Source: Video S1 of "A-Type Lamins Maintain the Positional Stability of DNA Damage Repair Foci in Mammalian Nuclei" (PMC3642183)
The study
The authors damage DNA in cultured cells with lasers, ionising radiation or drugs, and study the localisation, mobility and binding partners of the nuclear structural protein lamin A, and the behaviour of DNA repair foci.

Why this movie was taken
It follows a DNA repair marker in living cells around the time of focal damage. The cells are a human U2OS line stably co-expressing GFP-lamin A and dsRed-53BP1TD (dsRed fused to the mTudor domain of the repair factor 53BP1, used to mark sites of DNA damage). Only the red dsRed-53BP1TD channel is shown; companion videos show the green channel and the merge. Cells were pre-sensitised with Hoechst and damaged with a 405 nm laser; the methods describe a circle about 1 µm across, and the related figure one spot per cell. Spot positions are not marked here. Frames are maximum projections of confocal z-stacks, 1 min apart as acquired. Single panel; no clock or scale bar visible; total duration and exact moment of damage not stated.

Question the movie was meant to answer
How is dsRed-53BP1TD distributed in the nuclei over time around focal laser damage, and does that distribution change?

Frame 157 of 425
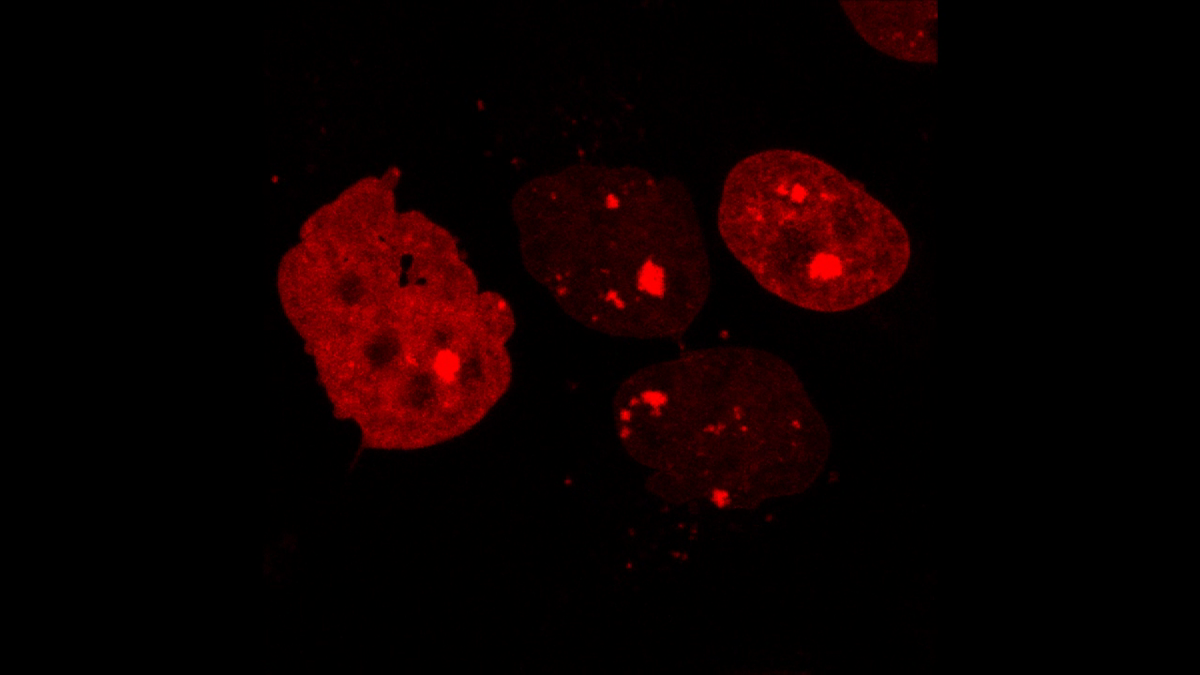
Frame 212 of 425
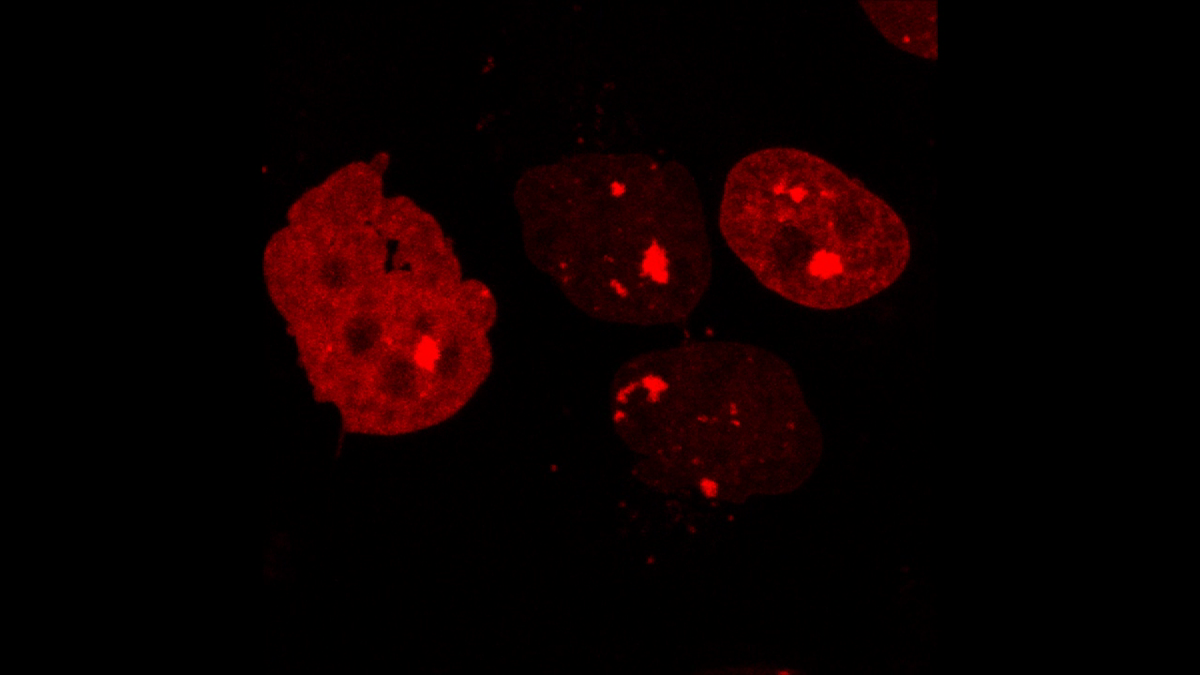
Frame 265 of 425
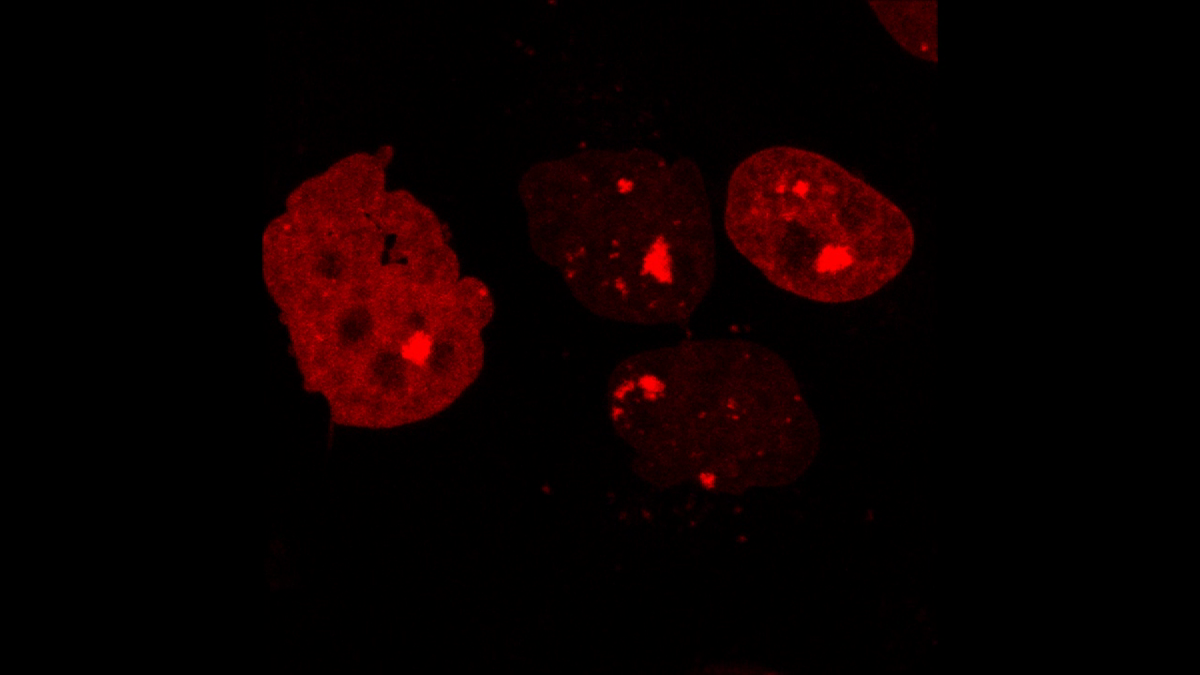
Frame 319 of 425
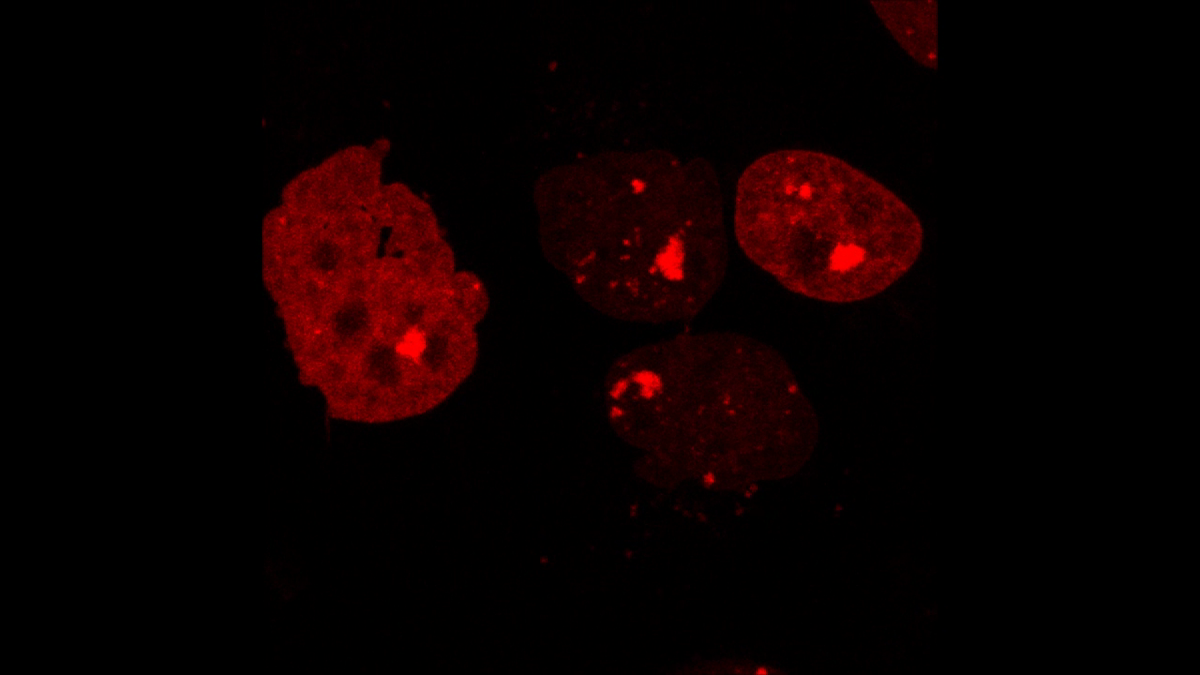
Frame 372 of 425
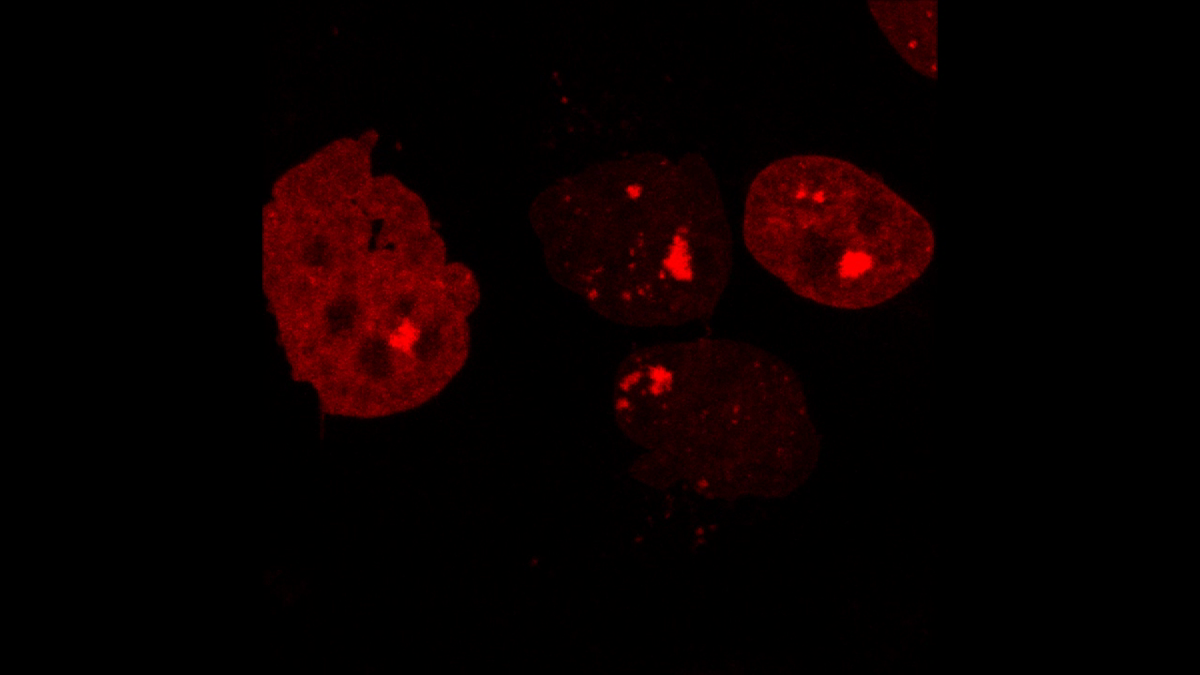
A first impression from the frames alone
Damage marker forms a beaded arc around a dark core and repeatedly links and breaks up. Seen: a compact site and one satellite at about frames 53-110 become a curved row of beads (about 157-231) partly enclosing a dark area. The row then loosens, partly re-bridges and becomes a ragged cluster that persists to the end. The other three main sites stay as single blocks. Inference: marked chromatin may be spreading along a surface such as a nucleolus or envelope fold, or separate lesions may be gathering on one. An arc fits a surface better than isotropic spreading in open nucleoplasm. The dark core has not been identified as a nucleolus, and projection could make separate planes look joined.

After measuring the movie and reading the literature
Repair-marker arc forms by separate foci joining
In one of four laser-hit nuclei, a curved row of DNA-damage marker forms as separate spots appear at different times beside the first and partly join; the cause is untested, and neither spreading along an identified surface nor repeated linking and breaking is shown.

Broken DNA gathers 53BP1 into bright foci. The first reader saw, in one laser-hit nucleus, a beaded arc around a dark core that repeatedly linked and broke up. The claim rests on 1 of 4 laser-hit nuclei with no independent repeat. Depth, nucleolar identity and separate lesions cannot be tested here, because only projections without those labels exist.

The arc is real. After reducing 425 frames to 99 time points and registering the nucleus on lamin A, it is clear in the red movie and the merge and visible in the paper's Figure 1B. Solidity of the main piece falls to 0.68; the other three sites stay between 0.84 and 0.96 at sampled times after onset.

It does not grow as one advancing front. The main site is bright at the start, a second bead rises within two minutes, a third at about 24 min and a middle one at about 26 min. The middle bead is its own peak, divided from the main site by a valley. Two of three secondary beads clearly rise from background; the third may be a small earlier focus that moved about 1.5 um.

Some movement is involved. Bead 2 and the middle bead approach each other by about 1 um before fusing, and bead 2 loses about a fifth of its excess while the middle bead doubles. So local appearance and short-range coalescence both contribute, and transfer between those two is possible.

Linking happens essentially once. Bead 2 and the middle bead join between about 36 and 48 min and stay joined; the bridge to the main site thins; bead 3 never properly joins. The repeated breaks are mostly threshold flicker.

A dark patch 2-3 um wide is present from the first minutes. It could be a nucleolus, but the dark discs of the left nucleus are not clearly lamin-poor whereas this patch is somewhat so. The arc's fitted centre is about 3 um away and the space inside is at background, though it was slightly dark early. Distance to the envelope rises from about 1 to over 5 um along the arc. Guidance by a surface is weakened, not excluded.

The paper shows the arc, but I found no discussion of it. Merging and splitting of 53BP1 foci in living U2OS cells and pairing over 2 um are published. What remains new is one arrangement and its staggered timing in one nucleus.

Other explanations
1. Lesions moving together and coalescing as the main cause (about 15%). For: bead 2 and middle peaks converge about 1 um; pairing by movement is published. Against: the middle bead rises from background between its neighbours.
2. Spreading on a nucleolar surface (about 12%). For: a dark patch exists before the arc, and the inside of the arc was slightly dark early (0.80x). Against: discontinuous onset, arc centre about 3 um from the patch, inside at background later. The loose fit makes this weak evidence.
3. Projection or focus effects as the main cause (about 8%). For: maximum projections only; apparent contact may be overlap. Against: other foci in this nucleus are steady at tp25-30 (centre 4.3 to 4.2, bottom 5.7 to 5.8).
4. Spreading on the envelope or a lamin fold (about 5%). For: beads 2 and 3 are about 1.0-1.7 um from the thresholded edge. Against: distance rises to 3-6 um along the arc, and no matching fold is seen in lamin averages.

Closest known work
Nearest: PMC5855741 (opened). Live U2OS cells, 53BP1-GFP, 75 min after alpha particles, X-rays or both; foci merge (16-24% per nucleus) more than split (about 5%). Same: cell line, marker family, timescale, merging and splitting. Differs: radiation, not a laser spot; no arc in the passages read.
PMC5290537 (opened): minimal 53BP1 foci pair by movement, over 85% from within 2 um; fission also seen. Same: short-range joining, like the bead 2-middle convergence. Differs: here at least the middle bead first appears between existing foci.
PMC4756852 (opened): high laser input spreads gammaH2AX through the nucleus. Same: response beyond the laser site. Differs: laser; no beads.
PMC3743843 (search result only): heavy-ion gammaH2AX foci in and away from tracks.
PMC3642183 (source, opened): shows the arc, no discussion found.
Left as new: only the particular arc-shaped arrangement and staggered onset, in one nucleus.

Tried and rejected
Repeated bridging: not supported at three thresholds or by gap depth. Wrapping of the dark core: offset about 3 um, weak because the fit is loose. Lamin fold under the arc: none seen in registered averages. Duplicate frames and drift: one frame per acquisition, rigid registration. Focus jump at bead onset: other foci steady. S4 as repeat: not comparable. First frame-difference threshold found no jumps in S1 or S2 and was corrected (then 16). Dropped from my first draft: that beads stay at nearly fixed places, and that all three arise in place. Not run: tracking of bead 3's possible precursor, 3D checks.

